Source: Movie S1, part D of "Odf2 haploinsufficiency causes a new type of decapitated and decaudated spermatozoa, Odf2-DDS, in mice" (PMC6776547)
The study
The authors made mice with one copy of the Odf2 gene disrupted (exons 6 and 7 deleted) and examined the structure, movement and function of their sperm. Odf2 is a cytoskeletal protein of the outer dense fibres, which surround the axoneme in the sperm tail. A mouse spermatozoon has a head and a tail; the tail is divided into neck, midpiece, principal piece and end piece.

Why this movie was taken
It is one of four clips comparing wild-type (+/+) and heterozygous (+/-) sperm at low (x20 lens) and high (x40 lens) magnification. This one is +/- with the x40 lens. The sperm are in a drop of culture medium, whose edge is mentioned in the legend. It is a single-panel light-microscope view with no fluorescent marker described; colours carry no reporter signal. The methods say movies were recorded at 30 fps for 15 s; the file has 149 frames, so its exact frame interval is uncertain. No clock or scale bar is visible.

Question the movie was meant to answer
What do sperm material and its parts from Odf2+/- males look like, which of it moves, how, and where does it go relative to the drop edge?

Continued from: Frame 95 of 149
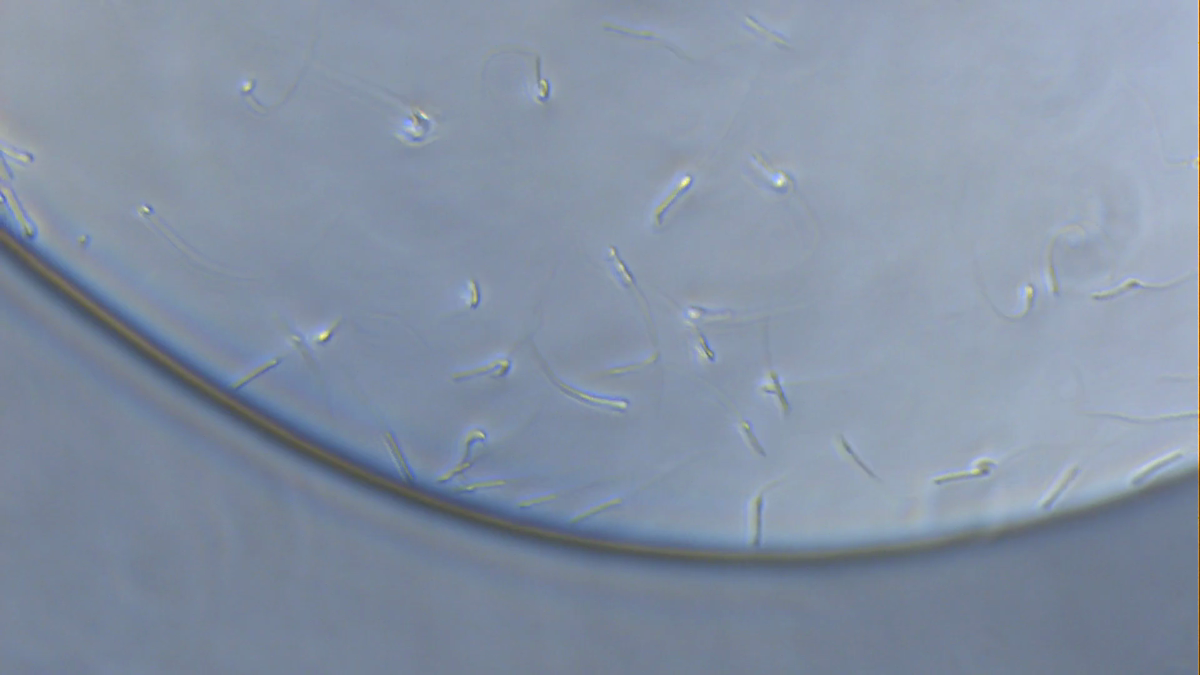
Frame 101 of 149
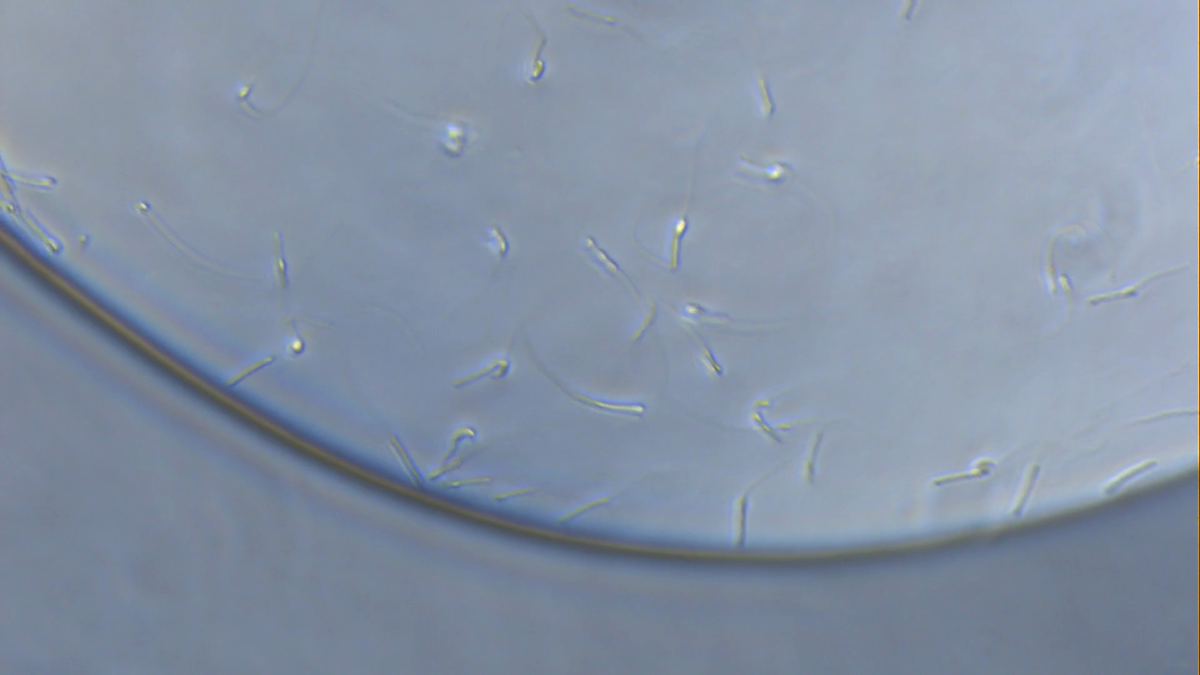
Sperm material keeps swimming through changing apparent shapes. The rod that left the compact sperm travels inward by about its own length, shortening to a bent stub as it goes. Tilting through focus could do this, so the frames do not settle whether it is folded. The coiled, knobbed piece also advances with its thread trailing, alternating between a bright spot and parallel strands, so it is probably turning over, its compact form kept.

Near the edge, the small rod escapes inward with its thread behind it, while the compact sperm slides across the rod's wake, knob first. Their opposite courses again point to self-propulsion.

The rod that met the beaded rod's thread swings steep and moves inward, one end staying at the thread. It may be sliding along it or lightly snagged. A knobbed rod mid-drop turns upright and advances, a faint line leaving its leading end at a sharp angle, either a second bent segment or another cell's thread.

The curved tail gains a little ground. Several edge rods slide the same way; none crosses.

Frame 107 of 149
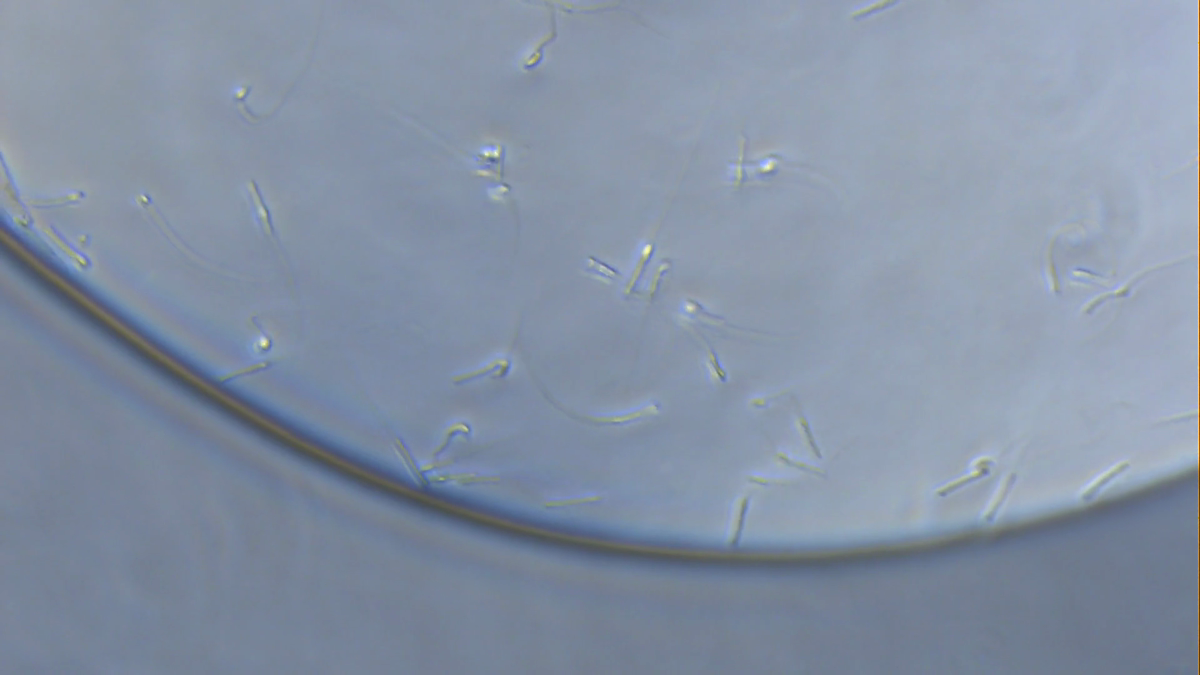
Contact between these sperm goes beyond simple overlap here, but still does not hold them together. The rod that had seemed snagged on the beaded rod's thread swims free inward and meets the knobbed rod end to end. Its leading end appears hooked, then it slips around and lies alongside. The collision may have bent that tip, or tilting may have revealed an existing bend. Continued progress favours active beating.

The beaded rod shortens and its outline doubles, which fits a rod tilting out of focus as well as a fold. The coiled, knobbed piece and a short bent piece converge until they nearly touch, the latter's thread trailing behind. Another rod swims through a blurred phase and crosses the turning knobbed piece, which barely moves.

On the far side, the short bright tail has come round to where it was at frame 45, closing a loop between one and a half and two rod lengths across. It clearly beats, but its path is bent into a circle.

The curved tail bends more deeply and gains little. Stuck folds persist; two edge rods slide the same way, and none crosses.

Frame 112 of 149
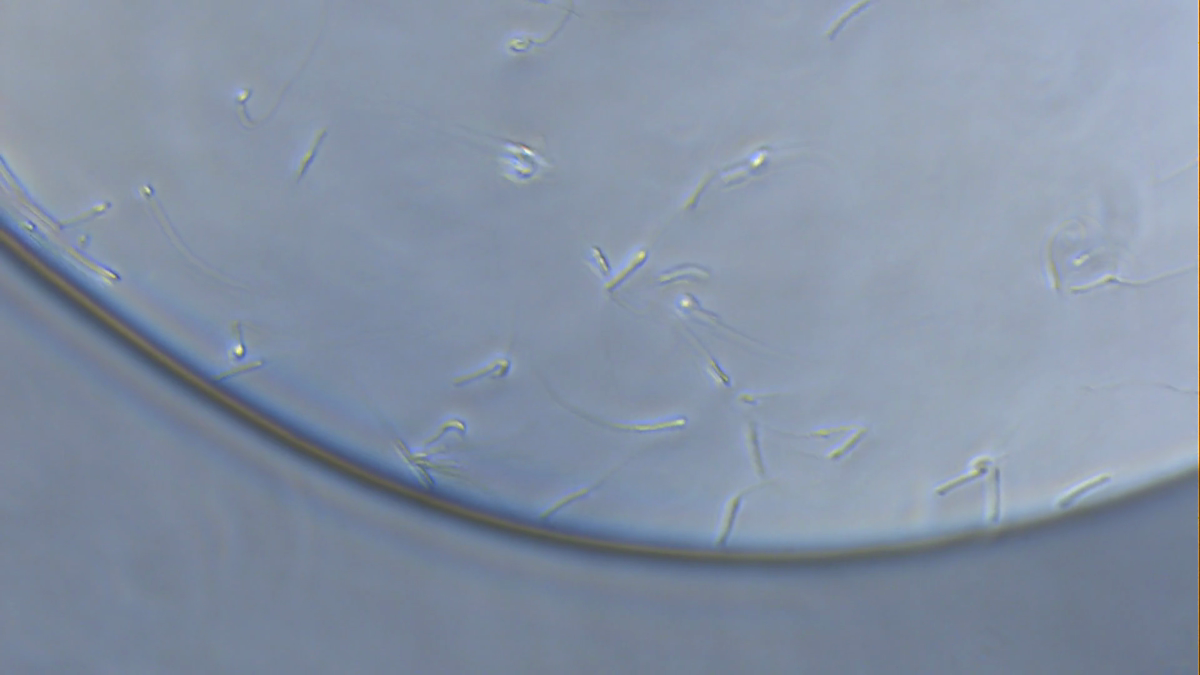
Beating frees these sperm from contacts and turns them. The rod that had crossed the turning knobbed piece swings into line with it and then moves off toward the knobbed rod, while the turning piece stays put, so the crossing did not join them. Near mid-drop, the rod with the hooked tip becomes a smooth arc and turns away from the knobbed rod. Because the hook spread into a broad curve, it was probably an active bend rather than a collision kink.

Near the edge, the compact knob-ended sperm, which has crossed most of the field, slows beside a rod whose tip rests at the boundary. A folded tail can therefore swim many rod lengths and reach the margin.

The coiled piece and its neighbour now overlap in one compact cluster that shifts only slightly. Another rod tilts nearly out of focus, reappears and moves inward. At the top, a rod swings its slant back and forth while creeping forward, as expected from dynein-driven beating with modest thrust.

The curved tail straightens somewhat and gains about half a rod length. Stuck folds persist, and none crosses the boundary.

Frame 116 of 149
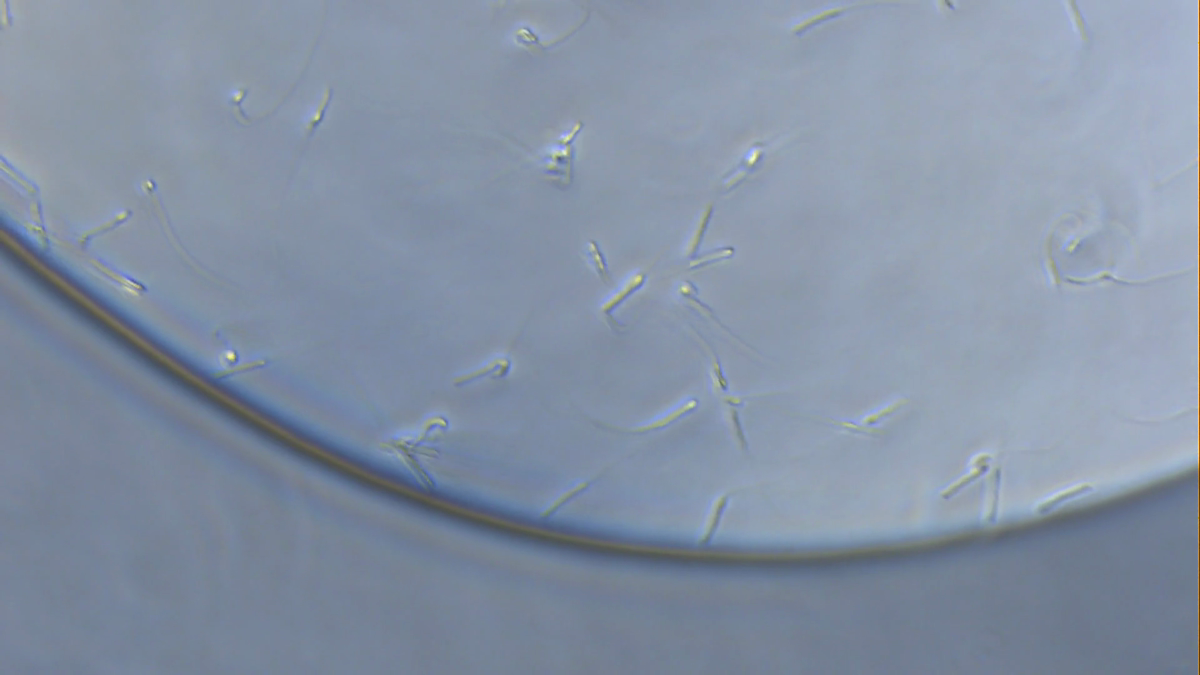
Bending by these sperm tails now turns into travel. The arched piece, earlier read as a rod with a hooked tip, straightens over these frames and moves away from the knobbed rod, arguing further that its hook was active bending rather than a collision kink. Its outline is doubled while arched, which focus could produce as easily as a fold. The rod that left the turning knobbed piece nearly vanishes, reappears sharply and advances to meet it, probably after tilting out of focus.

The coiled piece and its neighbour begin to resolve: a strand emerges from their cluster, swings round and projects inward as a rod, though its owner is unclear. The knobbed rod moves edgeward, and the faint line follows its lower end, favouring an attached bent segment over another cell's thread.

The curved tail's rod swings steeper with a small gain. The compact sperm hardly moves now that it has reached the margin. Pieces slide along the boundary in opposite directions, stuck folds persist, and none crosses.

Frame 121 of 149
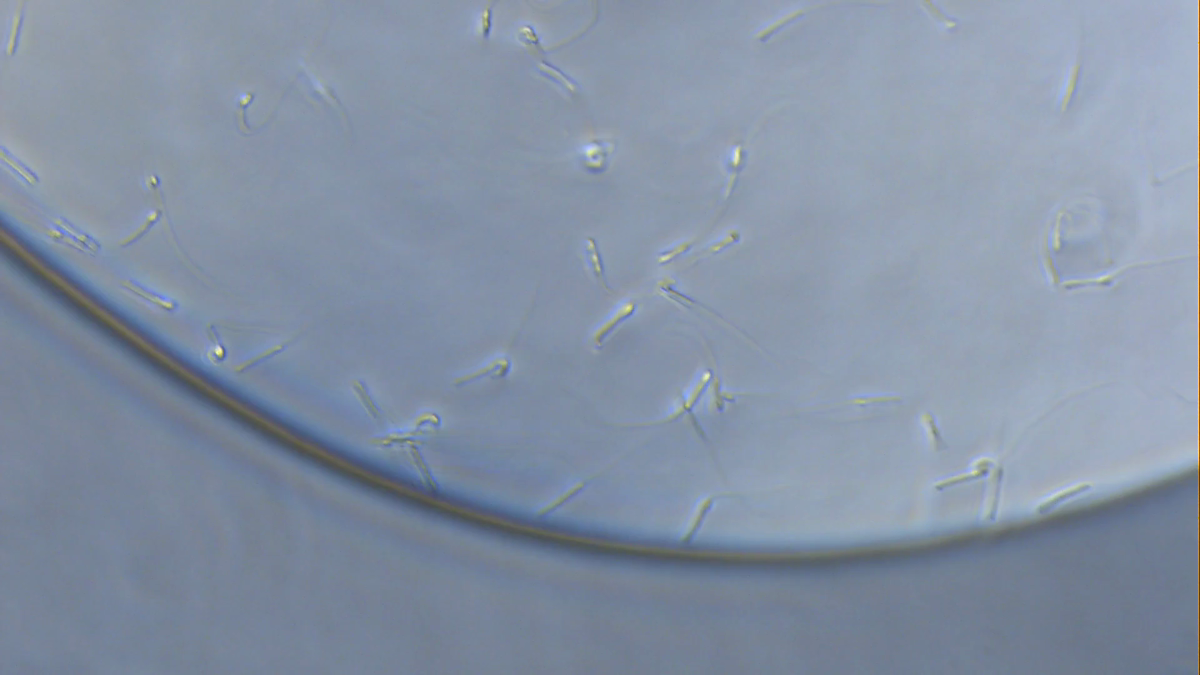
Separations dominate this interval, and one confirms that a coiled sperm and its neighbour had only overlapped. The rod projecting from their cluster bends, comes free with a doubled outline and swims inward toward the kinked, knobbed piece at the top. The coiled piece stays a compact bright spot and shifts only slightly, so its coil survived the contact. On the far side of the curved tail, another V opens into two cells: one turns edgeward toward a stuck fold, while the other lies flat with its long thread extended. At the hooked fold near the edge, a rod swings round and draws away inward, leaving the fold closed.

The curved long tail now moves more freely: its rod swings up from the edge and its tip advances by more than half a rod length, so its thrust was never lost and its path is bending inward. A rod beside it swings from steep through nearly flat to steep, ending across it. The compact sperm, close to the edge, has almost stopped. The knobbed rod creeps edgeward as its angled segment becomes harder to see. None crosses the boundary.

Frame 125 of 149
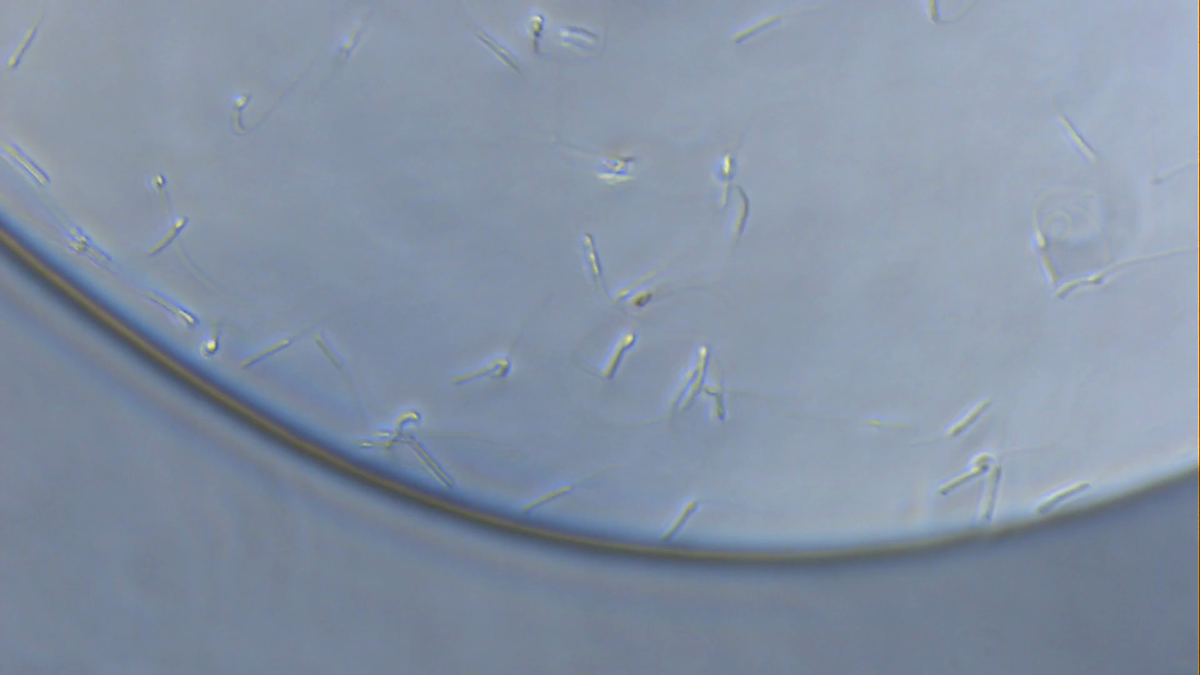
Active bending again turns a sperm piece around. Beside the turning knobbed piece, a rod hooks at one end, swings toward that piece, and within a few frames the hook opens into a broad arc. A fixed kink would keep its shape, so dyneins are probably bending the axoneme.

Other sperm keep changing apparent form without clearly unfolding. The original bright-ended piece mid-drop meets a thin rod and shrinks to a compact knob, its thread behind it, probably turning end-on. The rod at the top passes the kinked, knobbed piece and shortens almost to a point before lengthening again. The coiled piece opens into several short strands, consistent with turning over.

The curved long tail keeps turning inward, its tip now pointing away from the edge. The rod crossing it swings back alongside it. The knobbed rod moves edgeward and its angled segment reappears, supporting an attached bend. Near the stuck fold, a rod reverses its slant; from the hooked one, another continues inward, thread trailing. Both folds persist, boundary pieces slide in opposite directions, and none crosses.

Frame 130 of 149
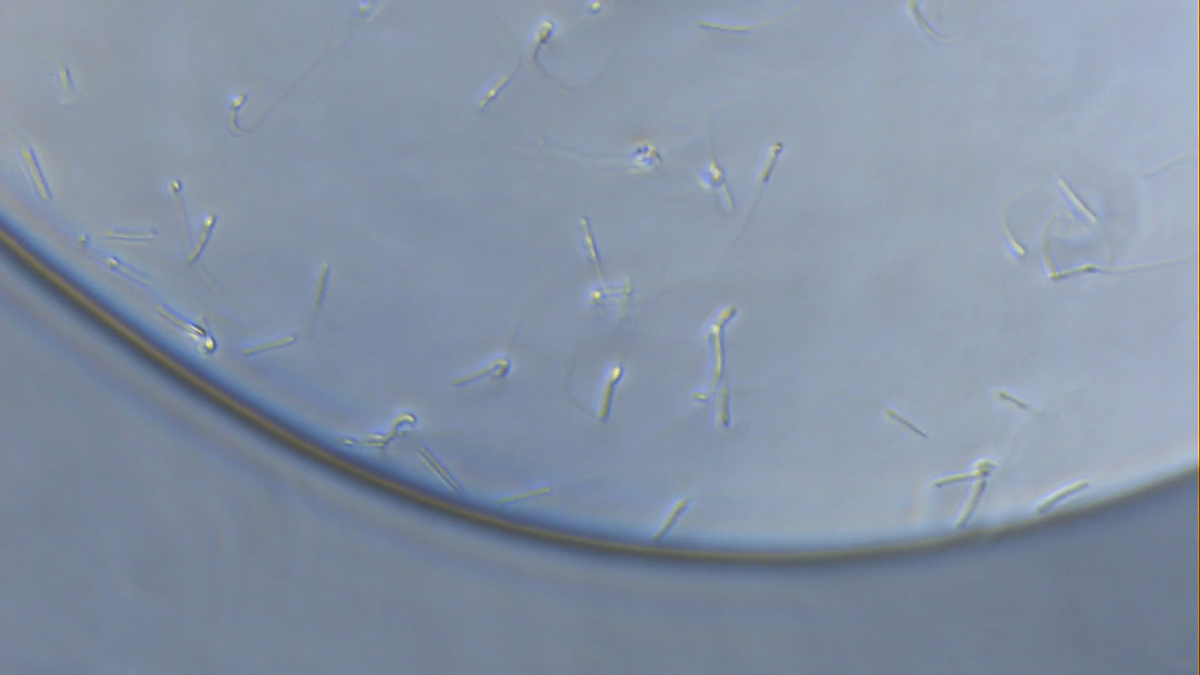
The rod beside the turning knobbed piece converts its bend into escape. Its hooked arc gradually straightens and it swims off inward rod first, thread trailing, while the knobbed piece mainly goes on turning. A wave passing along a beating axoneme would do this; a rigid kink would not. The coiled piece also travels by nearly a rod length, its thread drawn out behind and its body alternating between a bright spot and short parallel strands, so a compacted tail still generates thrust while probably turning over.

The knobbed rod keeps moving edgeward. Its faint line loops back from the leading end, so it is more likely a recurved principal piece than a short angled segment. The curved long tail's rod now stands steep with its tip inward. A small rod that lay alongside slides up it and emerges beyond the tip, where the two briefly look like one bent piece; following them shows two cells, not a fold opening.

The original bright-ended piece overlaps the thin rod's lower end. The rod at the top swims out of view. Stuck folds persist and none crosses.

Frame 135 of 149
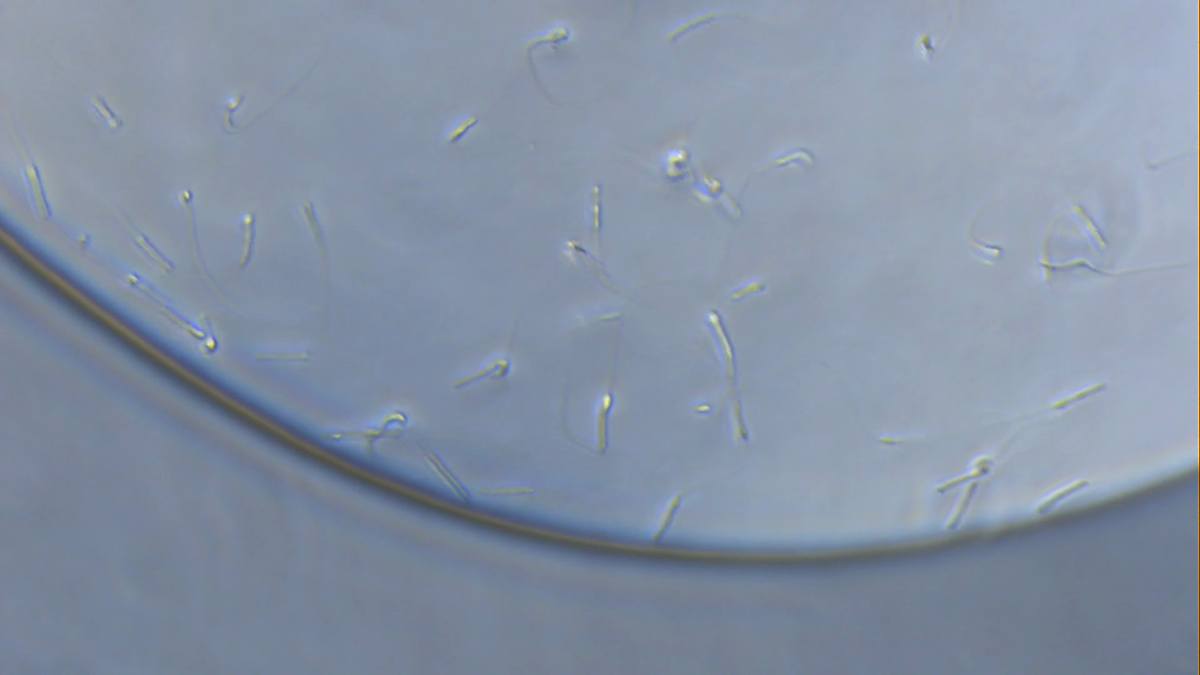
Separation again shows that these tails had only touched. The small rod at the curved long tail's tip pulls away and swims inward, leaving the long tail's rod smooth and unbroken, so no fold has been seen to open.

The same happens at the original bright-ended piece, where a thin rod emerges beneath it, swings past vertical to nearly flat and lies clear.

The rod that escaped the turning knobbed piece curls at its leading tip, and the curl widens into an arc along the rod while its thread trails. Recurrence of this shape in a freely swimming piece supports dynein-driven bending rather than a collision kink. Near the edge, a rod swings steeply both ways while advancing about a rod length, yet a similar neighbour swings with little gain, so beating and thrust again differ.

The coiled piece, still swimming with its thread behind it, reaches the turning knobbed piece and touches or overlaps it. The knobbed rod moves edgeward with its looped thread. Near the edge, the compact sperm stays almost in place while a rod slides up to it along the boundary. Stuck folds persist and none crosses.

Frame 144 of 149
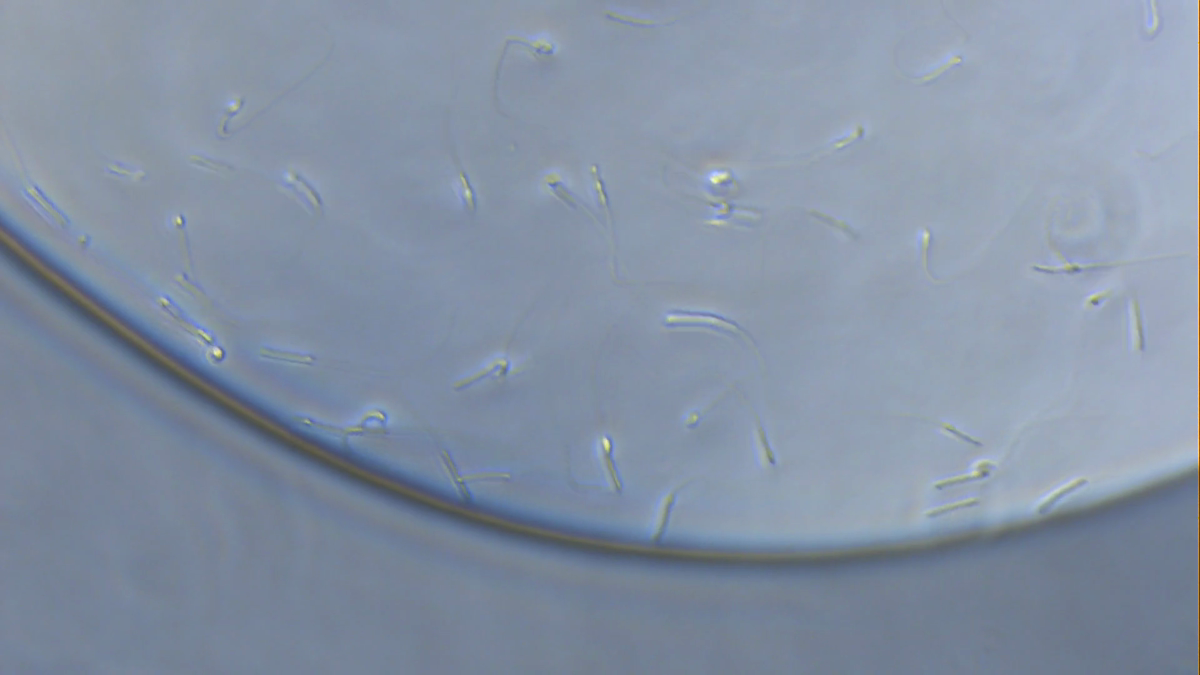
Slow body bends reorient these sperm, and turning does not always bring progress. The curved long tail swings its rod from steep to nearly parallel with the edge and arcs deeply toward its thread, while its tip gains about one rod length. Its turn continues in the same sense as before, so it is tracing a tight curve rather than a line, as an asymmetric beat would produce. Its rod looks doubled here but single in earlier frames, so this is one thick rod and not two arms. The rod that overlapped its thread draws away edgeward.

Other tails convert bending into travel. The rod that curled at its tip straightens and moves on, thread trailing, so that curl was again reversible. A small rod beside the curved tail turns through upright and swims inward.

The original bright-ended piece passes alongside the beaded rod and opens a V with it, their threads nearly meeting, so this V is two cells. The coiled and turning knobbed cells stay together and shift, unlike most contacts. Near the edge, a rod crossing a stuck fold comes to lie separately beside it; the fold stays closed. None crosses.

